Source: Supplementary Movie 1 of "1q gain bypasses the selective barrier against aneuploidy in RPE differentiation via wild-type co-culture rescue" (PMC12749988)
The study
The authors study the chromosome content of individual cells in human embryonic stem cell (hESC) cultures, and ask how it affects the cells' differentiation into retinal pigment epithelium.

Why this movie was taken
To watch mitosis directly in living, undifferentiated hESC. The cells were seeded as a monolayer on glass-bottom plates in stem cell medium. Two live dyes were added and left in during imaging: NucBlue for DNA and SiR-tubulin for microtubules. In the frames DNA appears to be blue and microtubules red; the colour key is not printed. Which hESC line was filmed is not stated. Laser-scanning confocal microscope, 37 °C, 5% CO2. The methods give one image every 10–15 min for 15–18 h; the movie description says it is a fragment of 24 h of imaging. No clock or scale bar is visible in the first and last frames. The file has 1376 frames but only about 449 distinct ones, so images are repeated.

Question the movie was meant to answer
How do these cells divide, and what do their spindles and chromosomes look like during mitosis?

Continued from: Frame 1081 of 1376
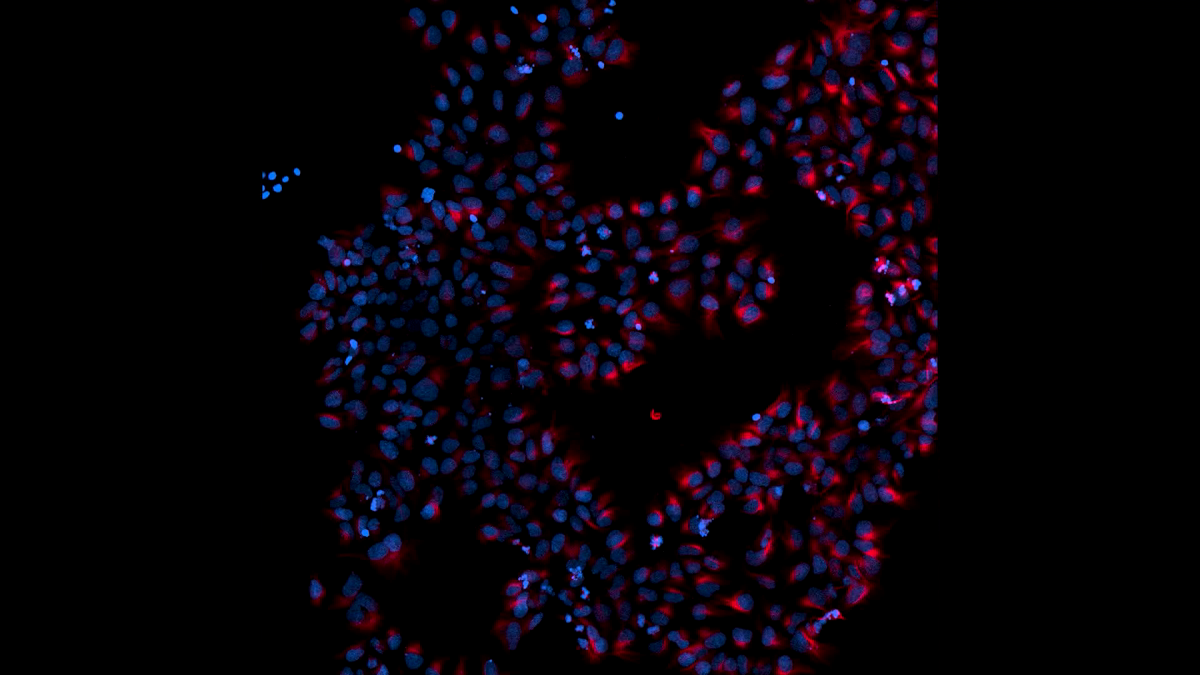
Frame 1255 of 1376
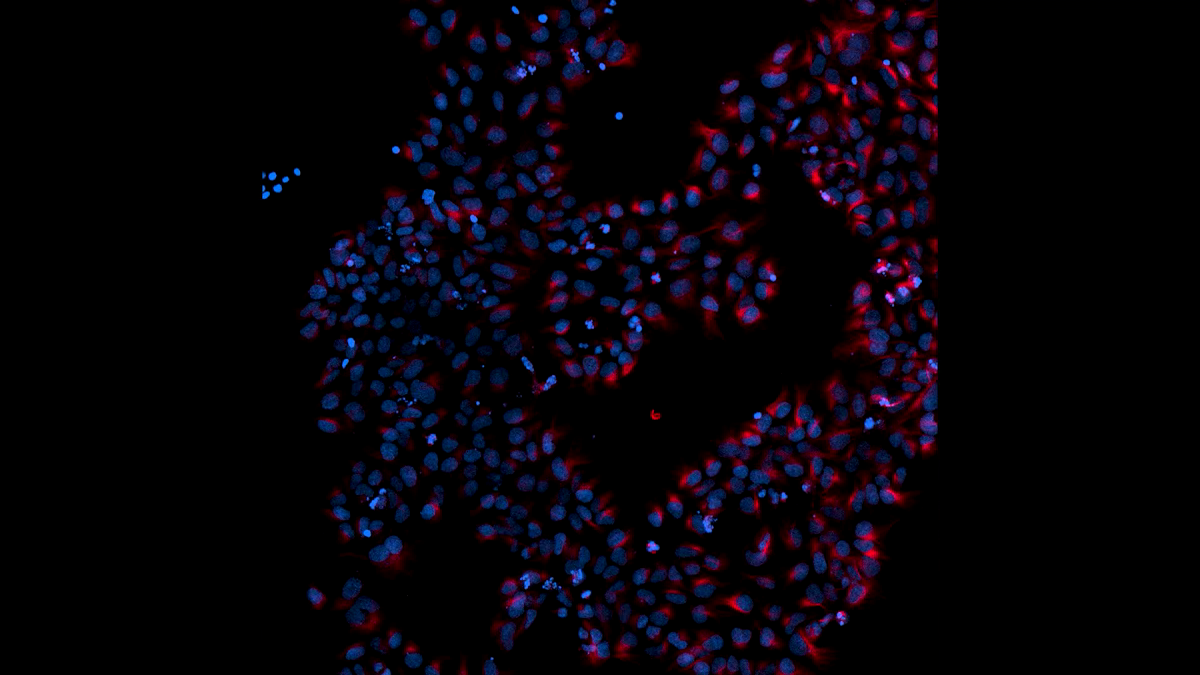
Another three-way anaphase occurs while deaths increase around it. Near the top of the central sheet, a cell that condensed about 6–10 h earlier spreads its star-shaped chromosomes and splits them into one small mass and a larger two-armed one, with tubulin at the poles. The arms then fuse, leaving two bodies, the larger with roughly twice the NucBlue signal. This is the 2:1 outcome expected when three poles segregate chromosomes but only two daughters form. The smaller daughter begins to dim, so it is probably rebuilding a nucleus rather than fragmenting.

At the lower tip of the central gap, the newly entered cell changes from two tubulin foci to three, and its chromosomes become three-lobed. A spindle can therefore turn tripolar after entry, by pole splitting or by separation of extra centrosomes, which are not labelled. The lobed cell in the left sheet waits until the last images, when its chromosomes start to spread.

In the left sheet, smooth interphase nuclei shrink into dense masses and then scatter into beads, consistent with apoptosis without a preceding mitosis in view; sustained dye or light exposure may contribute. Where the left and central sheets meet, two lumpy masses compact separately before tubulin joins them, so contracting, dying cells are likelier than separating sisters.

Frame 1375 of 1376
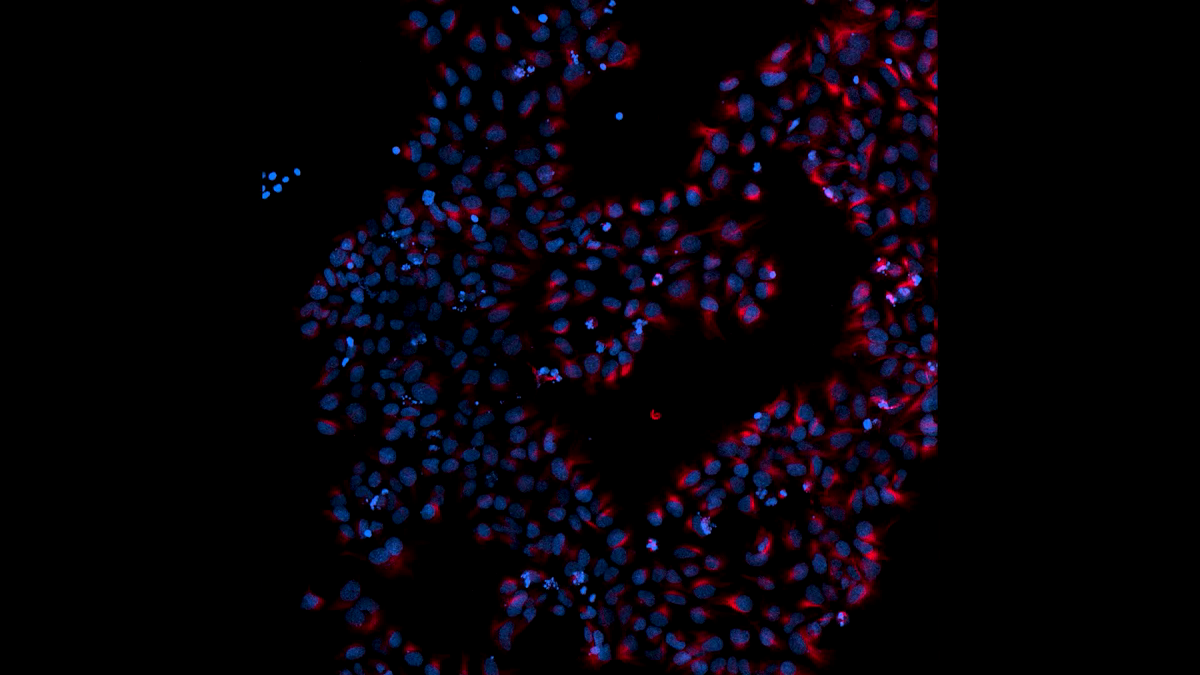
The recording ends with two long-delayed cells entering anaphase. In the left sheet, the lobed cell splits its chromosomes into one lower mass and a broken row of upper masses that settles into two larger clumps, with tubulin beside each group. The arrangement fits a tripolar spindle, and the separated sets start to dim without scattering, so this is division rather than death. In the central sheet, the cell that has been in mitosis since the first frame spreads its chromosomes in the last images and opens a gap between one pole on one side and two close foci on the other. Anaphase has begun after nearly the whole recording, but the film ends before its outcome.

The cell at the lower tip of the central gap keeps three tubulin foci and undivided, three-lobed chromosomes, so it is probably still held by the checkpoint. Near the top of the central sheet, the smaller product of the earlier tripolar division becomes a dim, lobed nucleus, while the larger stays compact.

Where the left and central sheets meet, the two lumpy chromatin masses draw together into compact beads with tubulin strands among them, as dying cells would. Most neighbours keep smooth interphase nuclei. Overall, two-way divisions, three-pole divisions, cells still waiting and deaths coexist; daughter chromosome content cannot be read here.

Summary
These hESC enter mitosis repeatedly, but many build spindles with three poles, and their exits diverge. Known biology explains the logic: the spindle checkpoint restrains anaphase until kinetochores attach, then APC/C and separase release the sisters. Times assume even spacing over 15–24 h and are uncertain.

In the first 3–5 h (to frame 283), several cells split their chromosomes between two poles, and daughters joined by thin tubulin began decondensing. By 5–8 h (frame 457), a cell beside the lower gap divided on a tripolar spindle, while a neighbour whose three tubulin foci had become two divided in two. By 9–14 h (frame 793), one outer-margin cell had split three ways, a second had merged its poles and divided in two, and a delayed lower-right cell was breaking up. Later, cells that had waited many hours still divided, some in two (frames 886–1012) and some on three poles (1117–1165 and from about 1255), while nuclei that had been in interphase also died. At the end most cells were in interphase, one cell in mitosis since the first frame was starting anaphase, and another still held three poles. Checkpoint delay is inferred, and dyes or light may have contributed.

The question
Largely answered for spindle shape. Normal-looking divisions occur: straight plates with two tubulin foci part into two masses and rebuild nuclei (frames 73–283). Tripolar spindles also occur: tubulin resolves three foci beside lobed or Y-shaped chromosomes in several cells. Five anaphases separate chromosomes in a three-pole pattern: beside the lower gap (421–466), at the outer margin (733–781), at the right edge (780–814), near the top of the central sheet (1117–1165) and in the left sheet (1255–1300). In at least three of these, two of the sets came together again, leaving two products. Other three-pole spindles became bipolar first (by 376 and by 523) and then divided in two. These are cells I could follow, not a census. Lagging chromosomes cannot be excluded, karyotype cannot be read, and without undyed controls I cannot say how often untreated hESC do this. Paclitaxel, a related taxane, induces multipolar spindles (PMC11203710).

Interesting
1. Three poles often gave two daughters, not three. Beside the lower gap and in the central sheet, one product had roughly twice the NucBlue signal of the other, against nearly equal shares in two-pole divisions. Cytokinesis probably cut only one of the possible planes. In human embryos, multipolar spindles have also been imaged before implantation (PMC7618924). Confidence is fairly high for the pattern, low for exact DNA content. Track such daughters with a histone and membrane reporter, then sequence them singly.

2. Some spindles lost a pole and divided in two after roughly 5–8 h or more in mitosis. In cancer cells, pole merging leaves faulty attachments (PMC2719800), and long mitoses can trigger 53BP1–USP28–p53 arrest (PMC4946878). So a tidy two-way split may still give aneuploid or arrested daughters. Confidence in the merging is good; the consequence is untested. Label centrosomes and kinetochores, and vary or omit SiR-tubulin.

3. In the left sheet, two parting chromosome masses rejoined into one ring-shaped nucleus (about 601–772), and a few unusually large nuclei are present from the start. Failed cytokinesis could double both genome and centrosomes and so feed later tripolar spindles. Confidence is moderate for the failed division and low for the link, since the two sets could overlap in depth. Measure DNA content in 3D with centrosome counts and OCT4 staining, and follow such cells into their next mitosis.

